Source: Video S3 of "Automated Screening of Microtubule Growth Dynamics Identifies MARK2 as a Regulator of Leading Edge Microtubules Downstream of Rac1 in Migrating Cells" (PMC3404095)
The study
The authors use RNAi and automated tracking of growing microtubule ends in human U2-OS osteosarcoma cells to ask which microtubule-regulating proteins act downstream of the GTPase Rac1, and what they do in migrating cells. MARK2, a kinase, is one of the proteins tested.

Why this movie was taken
It compares microtubule growth in cells at the edge of a scratch-wounded monolayer, filmed two hours after wounding. Left panel ("control"): control shRNA. Right panel ("MARK2 RNAi"): shRNA against MARK2. All cells stably express mKO-EB3 (shown in white), which binds microtubule plus ends only while they grow, so each moving comet marks one growing end. Spinning disk confocal, one image every 3 s; the printed clock (min:sec) runs from 00:00 to 03:00. Scale bar 10 µm. The wound and the leading edge are not labelled in the frames.

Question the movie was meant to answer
Do the speed, duration and direction of microtubule growth, near the leading edge and in the cell as a whole, depend on MARK2 in wound-edge cells?

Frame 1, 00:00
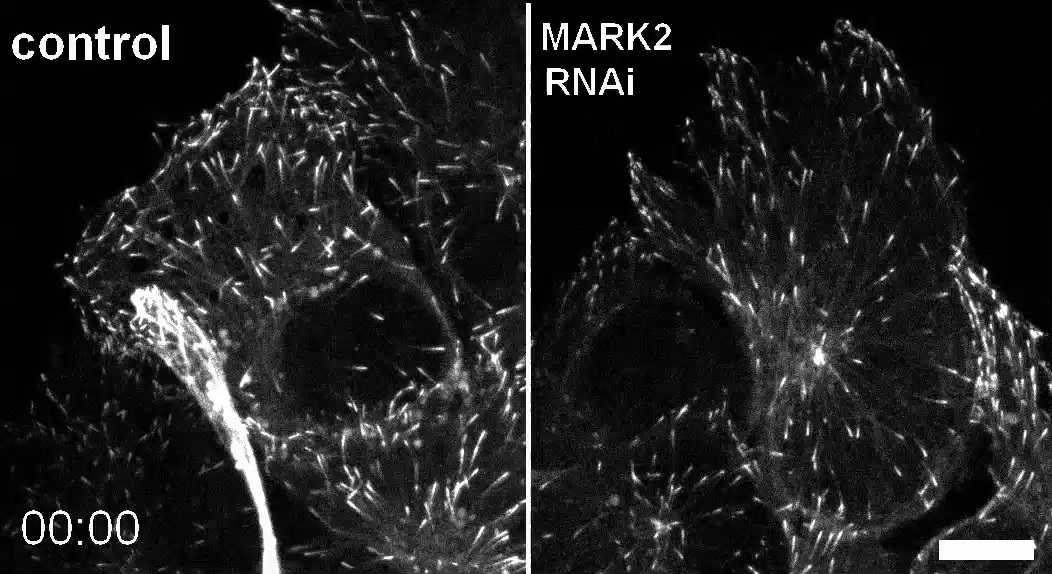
In these osteosarcoma cells at a wound edge, microtubules usually grow from the centrosome and Golgi, with their plus ends exploring toward the cell margin. EB3 binds the newly added, GTP-rich tubulin at a growing tip and leaves when growth stops, so paused and shrinking ends are invisible here. In migrating cells, Rac1 drives actin protrusion at the front and also favours sustained microtubule growth there. MARK2 phosphorylates microtubule-associated proteins, loosening their hold on the lattice. The experiment asks whether plus-end growth needs this kinase, especially near the leading edge.

Both cells are actively polymerizing microtubules, so losing MARK2 has not abolished growth. The control cell has many tips across its broad lamella, at mixed angles inland and crowded along the margin facing empty space, probably the wound. A few cross the dark nuclear region, above or below the nucleus. The intensely labelled cable beside it is probably a process of a cell expressing more mKO-EB3, enough to coat whole microtubules.

The MARK2-depleted cell has a clear aster around a bright focus, probably its centrosome, with tips lining its pointed, lobed margin. This aster may simply reflect focal plane or cell variation. Speed, duration and direction need the coming frames.

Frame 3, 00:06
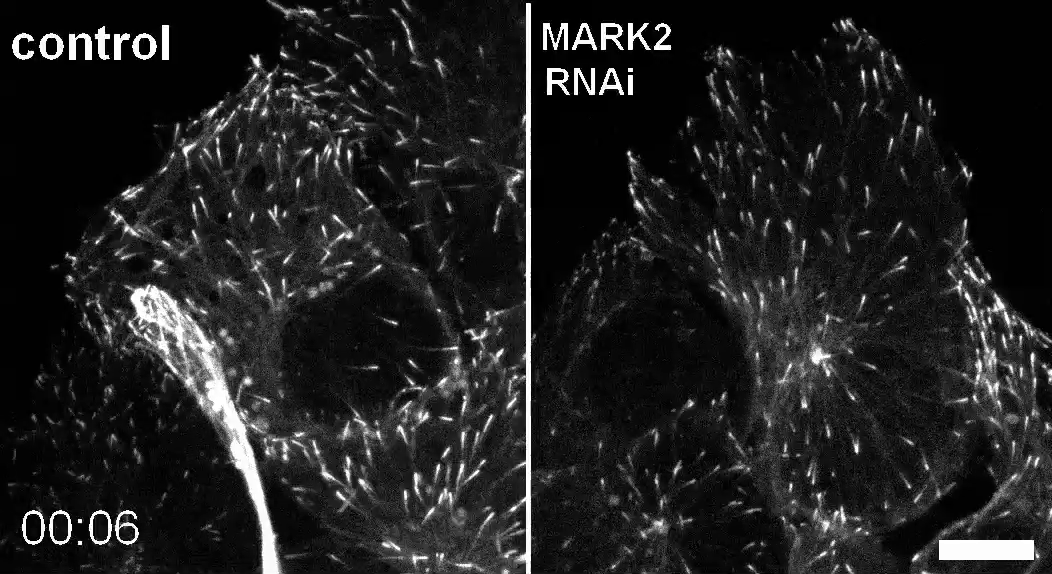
Individual plus ends now show continuous polymerization. In the control cell, several microtubules crossing above or below the nucleus keep their EB3 caps throughout and advance steadily away from the probable wound side, each by roughly 1 to 2 µm in 6 s. That is about 10 to 18 µm/min by eye, within the range reported for EB-marked growth in other cultured cells. The brighter head leads and the tail fades behind it, as expected if EB3 leaves the lattice as GTP-tubulin hydrolyses. So even a wound-edge cell sends some growth rearward; any polarity is a bias, not an exclusive direction.

In the MARK2-depleted cell, the probable centrosome stays put while comets around it change position and remain radially arranged, consistent with continued outward growth. Tips still reach its lobed margin. Both cell outlines are essentially unchanged, so microtubules are being remodelled much faster than the edge moves. Six seconds cannot establish a difference in speed or duration between the cells.

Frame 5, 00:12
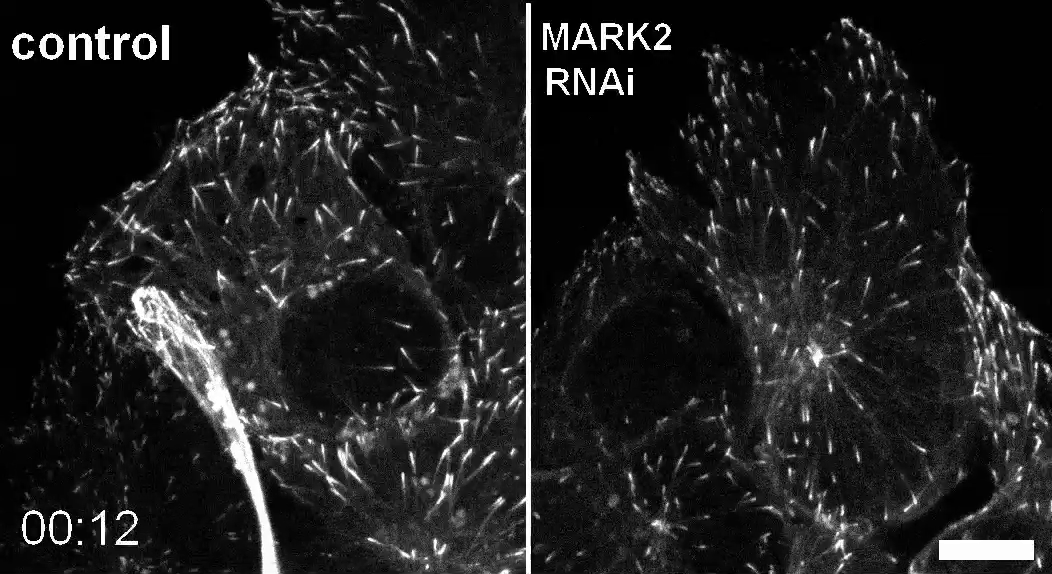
Microtubules in the control cell are growing at sustained rates but ending their growth individually. Two plus ends over or under the nucleus keep heading rearward, each gaining about 1.4 to 1.8 µm in 6 s, or roughly 14 to 18 µm/min. Another nearby advances the opposite way, toward the probable wound, at a similar rate with its tail trailing behind, so the earlier note's rearward description does not fit every end in this region. Opposed growth so close together suggests that direction is set by each microtubule's own path and probably by more than one nucleation site.

A fourth tip reaches the far side of the nucleus and its EB3 comet fades to a faint line. It has probably paused or begun shrinking as its GTP cap was lost, although leaving the focal plane would look similar.

The MARK2-depleted cell keeps its radial comet array, and a neighbour below also has a smaller aster. Neither edge moves appreciably, and no MARK2-dependent difference can be judged yet.

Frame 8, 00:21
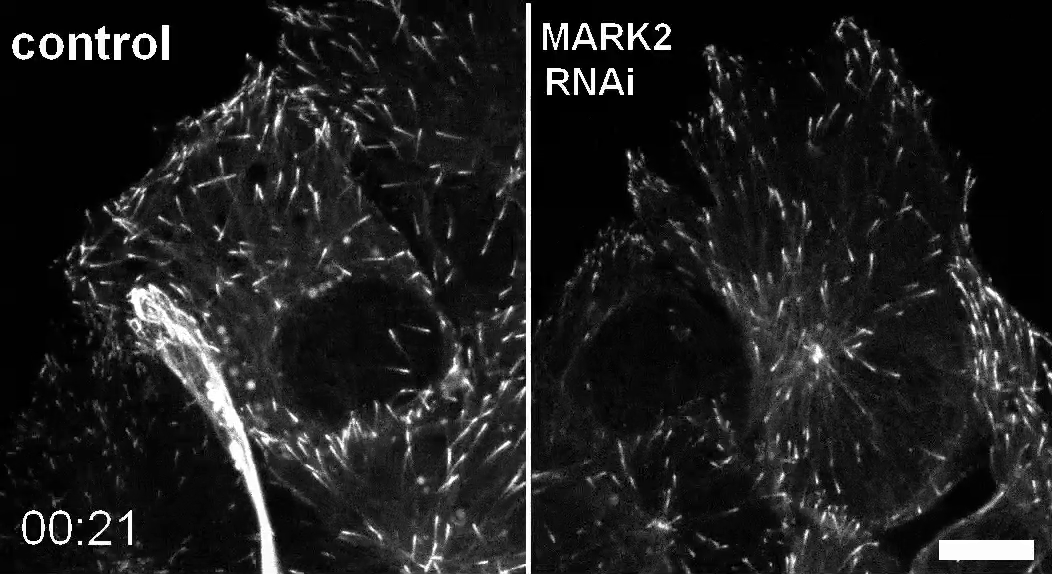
Several microtubules in the control cell now show sustained growth, passing over or under the nucleus without catastrophe. The two rearward tips there keep compact EB3 caps and gain about 2.1 and 1.6 µm in 9 s, while the opposing tip gains about 2.2 µm toward the probable wound. That is roughly 14, 11 and 15 µm/min by eye, advanced in steady steps. Such uninterrupted growth implies that tubulin addition keeps outpacing GTP hydrolysis, so the cap is never lost. The different rates and directions among close neighbours show how variable individual ends are within one cell, which is why the comparison needs many tracked comets.

At the nuclear border, EB3 comets trace a small curved, almost ring-like path, probably microtubules bending as they grow into an obstacle, or several crossing.

The MARK2-depleted cell keeps filling its aster with comets close to the probable centrosome, suggesting that growth is still being initiated there. Neither margin advances appreciably, and no MARK2-dependent difference is evident yet.

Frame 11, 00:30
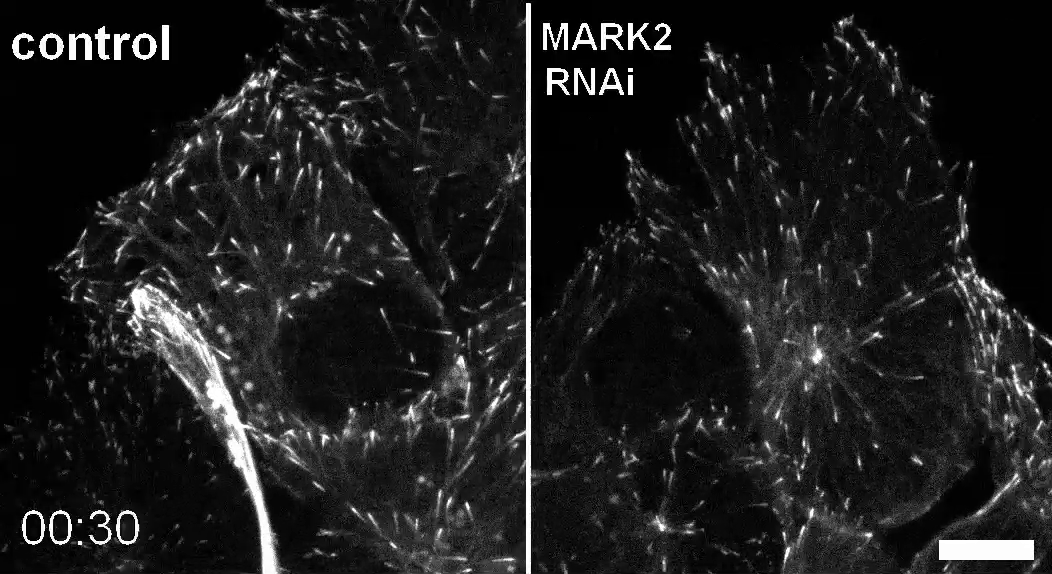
Plus ends in the control cell are sustaining growth rather than undergoing frequent catastrophe. The two rearward microtubules over or under the nucleus each gain a little over 2 µm in 9 s, and the opposing one about 2.4 µm, roughly 14 to 16 µm/min. The upper rearward tip has reached the nuclear border with its EB3 cap intact, so crossing the nucleus did not stop it.

A new comet appears at 00:27 beside the fading trail of the opposing microtubule and brightens by 00:30. It edges rearward while the opposing tip is still growing the other way, so it belongs to a separate microtubule, either one that restarted growth or one entering focus. Beside the nucleus, comets still trace curved paths around a small pocket, which strengthens the idea of microtubules bending around an obstacle, perhaps an organelle.

In the MARK2-depleted cell, several comets line up from the probable centrosome toward the side margin, suggesting that microtubules share a track. Both edges stay put, and no MARK2-dependent difference can be judged.

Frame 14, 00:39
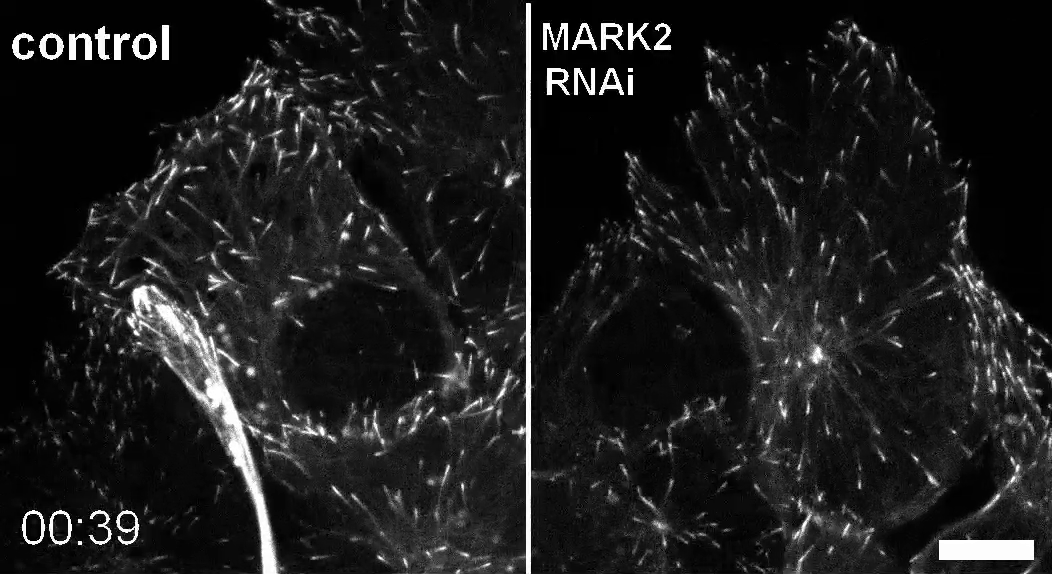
The control cell is replacing its set of growing ends: some growth episodes finish over or under the nucleus while others start or continue. The wound-ward tip all but stops after 00:30 and its EB3 comet is nearly gone by 00:36, probably because growth ended. The two rearward tips reach the nuclear border, where the upper one fades and the lower one still carries its cap. The comet that appeared at 00:27 keeps growing rearward, gaining about 1.7 µm in 9 s (roughly 11 µm/min), and another tip enters over the nucleus from the side nearer the EB3-rich process. The curved paths around the pocket beside the nucleus have dissolved into haze, which weakens the idea of a fixed obstacle; they were probably transient paths of a few ends.

Along the nuclear border nearer the wound, one tip keeps its cap and gains about 2.4 µm in 9 s, while a second comet grows the opposite way on a nearly parallel path. Between nucleus and wound margin, several comets form a small fan, either microtubules crossing or a local non-centrosomal nucleation site.

The MARK2-depleted cell still fills its aster with comets, including radial ones on the side away from its lobed margin. Neither edge advances appreciably, and no MARK2-dependent difference can be judged.

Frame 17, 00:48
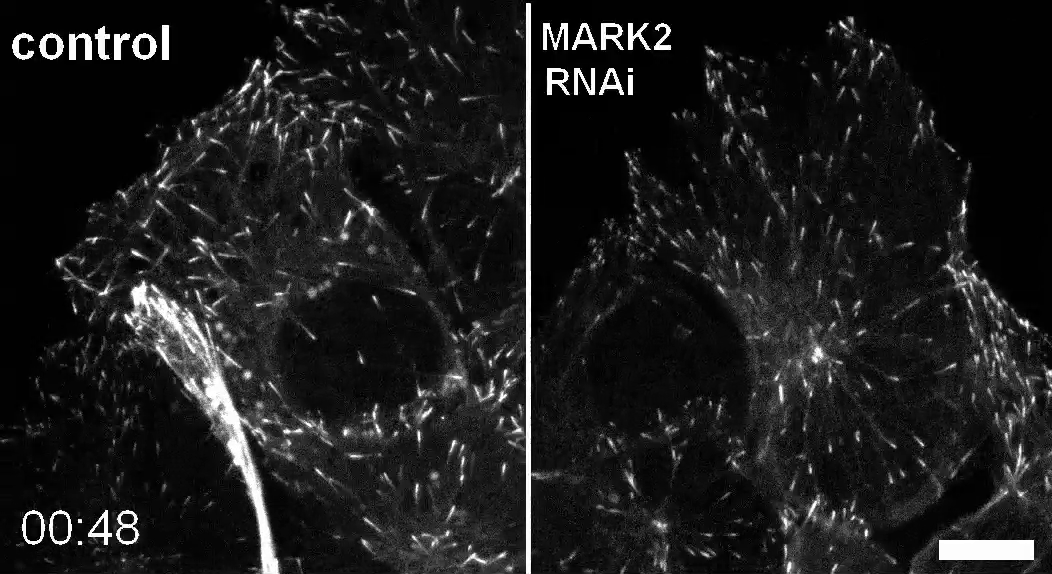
The control cell keeps growing microtubules across the region over or under its nucleus, mostly away from the probable wound. The tip that entered from the side border keeps its EB3 cap and gains nearly 2 µm in 9 s, roughly 12 µm/min, while another runs at about 13 µm/min to the rear nuclear border. Two more comets become distinct at 00:45, either restarting growth or entering focus: one heads rearward, and the other edges toward the probable wound.

Along the wound-side nuclear border, two microtubules grow past each other in opposite directions. Each gains about 2 µm in 9 s with its cap intact, so their directions must be set by their separate paths rather than by one cue shared across that region. The inland fan has spread apart as its comets grew on, and no further ends leave the same point, so either a chance crossing or a single brief burst of nucleation fits better than a persistent site.

The MARK2-depleted cell retains its radial aster and marginal tips, so growth continues throughout. Neither edge advances appreciably, and no MARK2-dependent difference can be judged.

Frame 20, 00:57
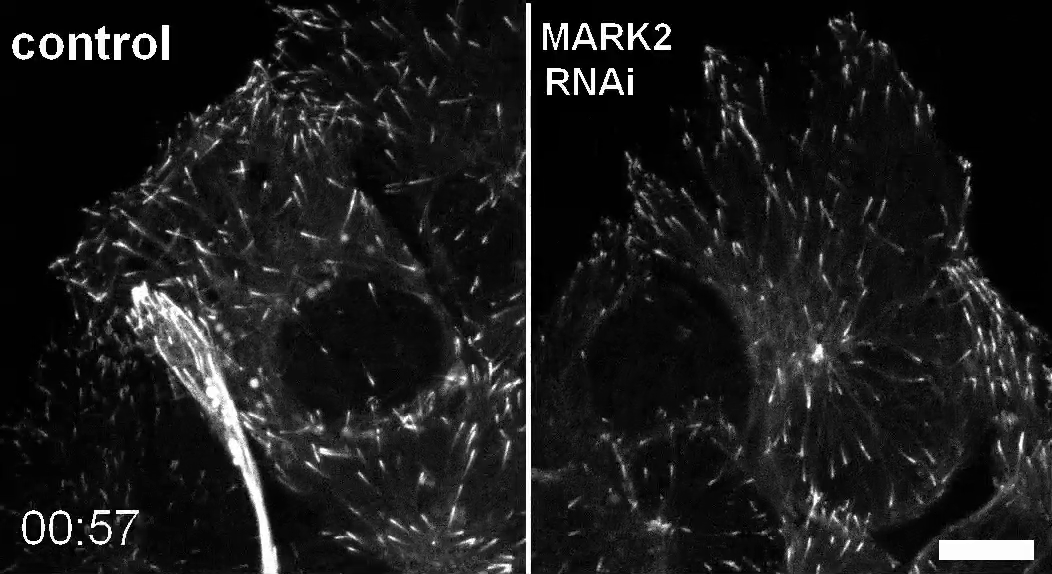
The control cell's microtubules keep growing in both directions over or under its nucleus, each at its own pace. The central rearward tip gains about 2.4 µm in 9 s (roughly 16 µm/min), while the tip that entered from the side border gains nearly 2 µm and its EB3 comet dims, so its GTP cap may be shrinking or the end leaving focus. A third tip grows more slowly toward the probable wound, at roughly 9 µm/min. The rearward microtubule that had reached the rear nuclear border no longer has a distinct comet there, having ended growth or merged with the crowded comets at that border. Along the wound-side border, the two microtubules that had passed each other both slow and fade. Closer to the wound, another grows about 2 µm up to the border with the neighbouring cell, its comet still bright.

In the MARK2-depleted cell, comets still surround the probable centrosome and point outward, consistent with continued initiation there. Neither margin moves appreciably, and ranges this broad in one control cell still preclude judging MARK2's effect by eye.

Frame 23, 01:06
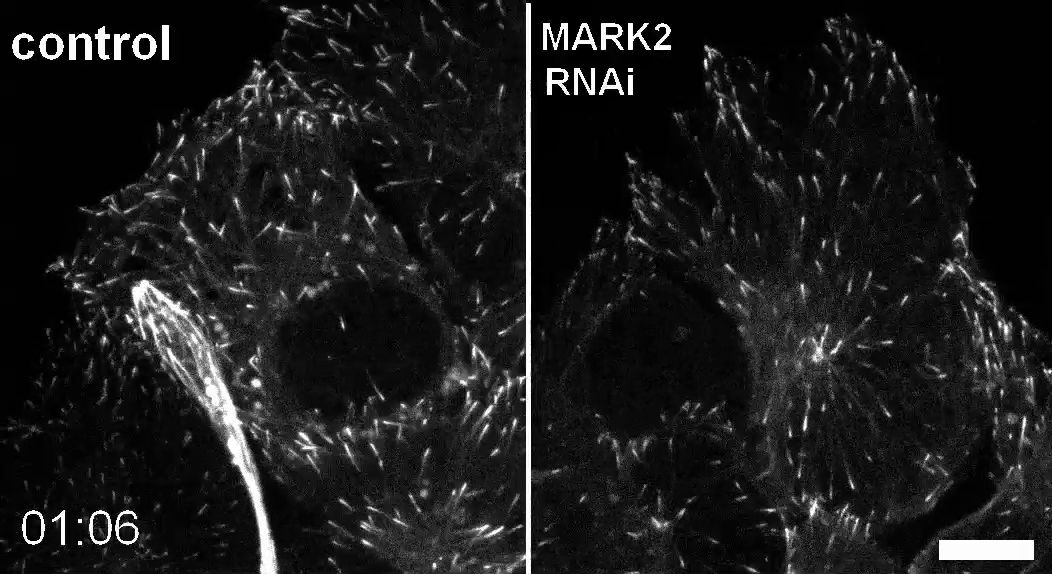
Growth rates change within single runs as well as between microtubules. Over or under the control nucleus, the dimmed rearward tip advances only about 0.8 µm in 9 s, down from about 2 µm, while its EB3 comet shrinks to a faint dot. Slowing together with EB3 loss favours a dwindling GTP cap over simple loss of focus, because a tip drifting out of focus need not slow. Its neighbour keeps a clear comet and gains about 1.9 µm, reaching the rear nuclear border. The tip heading toward the probable wound gains about 2 µm, faster than before, and crosses the opposite border still capped. Meanwhile a faint comet brightens into a new rearward run, about 1.3 µm in 6 s, probably by restarting growth or entering focus.

In the MARK2-depleted cell, the compact bright focus loosens into several short comets around the probable centrosome, as expected if new ends are growing out from it. Neither margin advances appreciably, and MARK2's effect still cannot be judged by eye.

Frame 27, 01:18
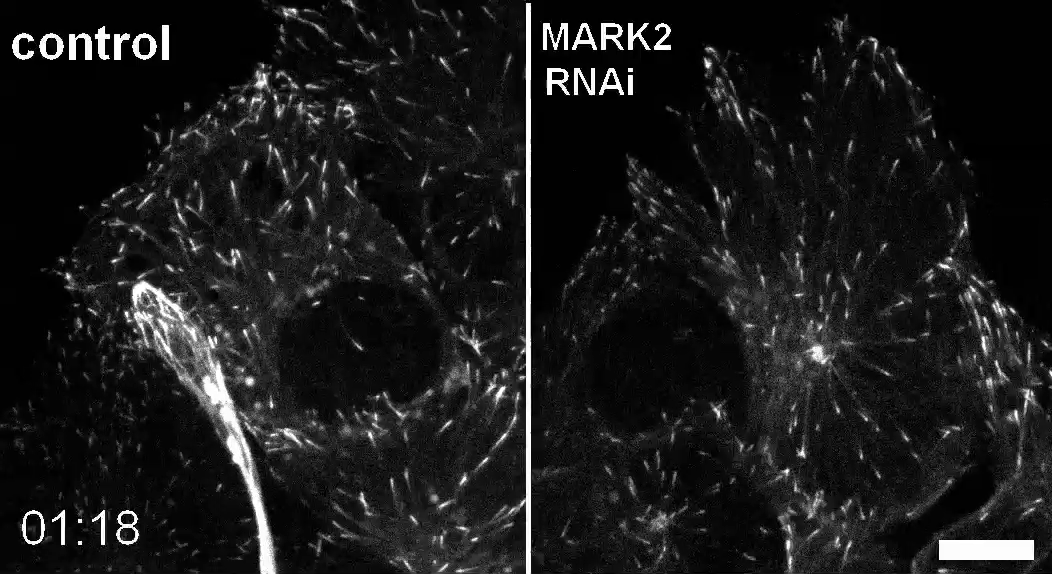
A control-cell microtubule passing over or under the nucleus sustains its rearward run while bending. The tip that had just brightened there gains about 3 µm in 12 s, roughly 15 µm/min, without losing its EB3 comet. Its path curves and a thin tail several micrometres long marks it, so EB3 leaves this lattice gradually as GTP-tubulin is hydrolysed. The bend probably reflects growth along the nuclear surface or deflection by other structures.

The slowing neighbour creeps another 0.8 µm or so by 01:12. Its comet partly brightens again on the way and is gone at 01:15. The cap therefore seems to have fluctuated before it was lost, rather than shrinking steadily, although a small change in focus could add to this and any later shrinkage would be unseen. The other rearward tip merges with comets at the rear nuclear border.

In the MARK2-depleted cell, the loosened focus becomes more compact again while comets still radiate outward, so its earlier loosening was a fluctuation, probably from uneven timing of new growth. Neither margin advances appreciably, and MARK2's effect remains unresolved by eye.

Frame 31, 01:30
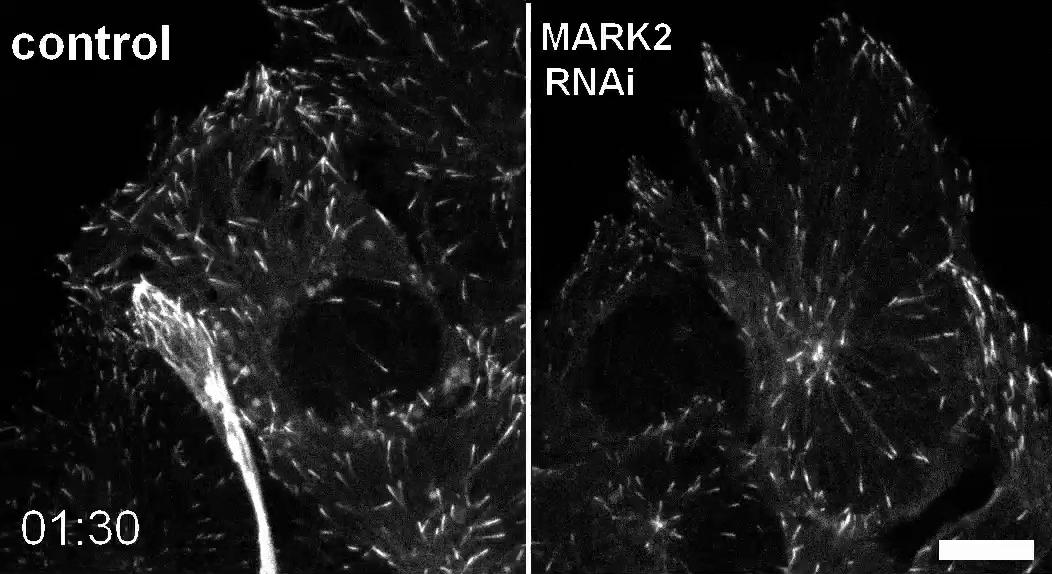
Several control-cell microtubules are growing in the same general direction over or under the nucleus, yet their plus ends run at different rates and stop independently. The curved microtubule's tip gains about 3.4 µm in 12 s, roughly 17 µm/min by eye, bringing its run to nearly 8 µm over at least 30 s. Its EB3 comet persists, so its stabilizing GTP cap has probably been maintained throughout. Two tips nearer the wound-side nuclear border gain about 3.0 and 2.3 µm, while a third gains nearly 2 µm by 01:27 and then fades to a trace by 01:30. That end has probably paused or begun shrinking, though leaving focus is possible. Its neighbours continue, which argues against a cell-wide signal halting growth.

In the MARK2-depleted cell, the compact focus again separates into several comets by 01:24, with others still spread radially, supporting uneven initiation around the probable centrosome. Neither margin advances appreciably, and these few control tracks cannot reveal MARK2's effect.

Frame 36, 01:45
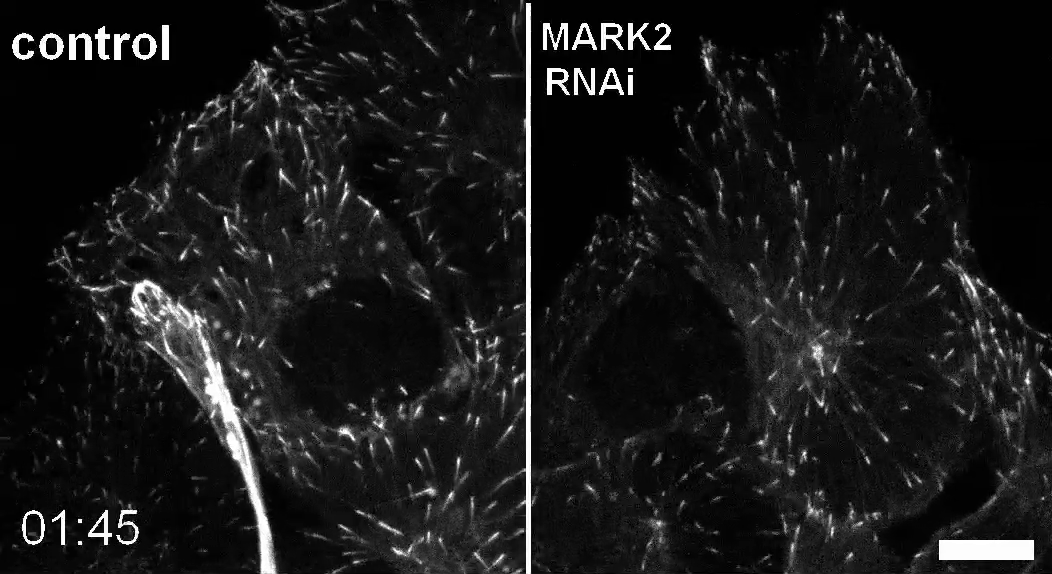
The control cell's long rearward run slows near the rear nuclear border without ending. The curved microtubule's plus end gains about 2.2 µm by 01:39, near 15 µm/min, then advances at only about half that rate until 01:45. Its EB3 comet shortens to a compact, bright spot instead of fading. Slowing with EB3 retained suggests that the end still holds a GTP cap while tubulin addition is hindered, perhaps by resistance near the border. A tip nearer the wound side averages only about 8 µm/min, its comet reduced to a short dot. Meanwhile a new tip crosses onto the nuclear region from the side nearer the EB3-rich process and gains about 2 µm in 9 s, so fresh growth is already replacing the slowed runs.

In that EB3-rich process, coated microtubules now curve around a blunt end that was pointed at 01:30. They are probably buckling or growing back from the membrane, since the end itself has not shifted.

The MARK2-depleted cell keeps radial comets around its probable centrosome and tips at its nearly stationary margin, so growth persists; any quantitative MARK2 effect remains unresolved.

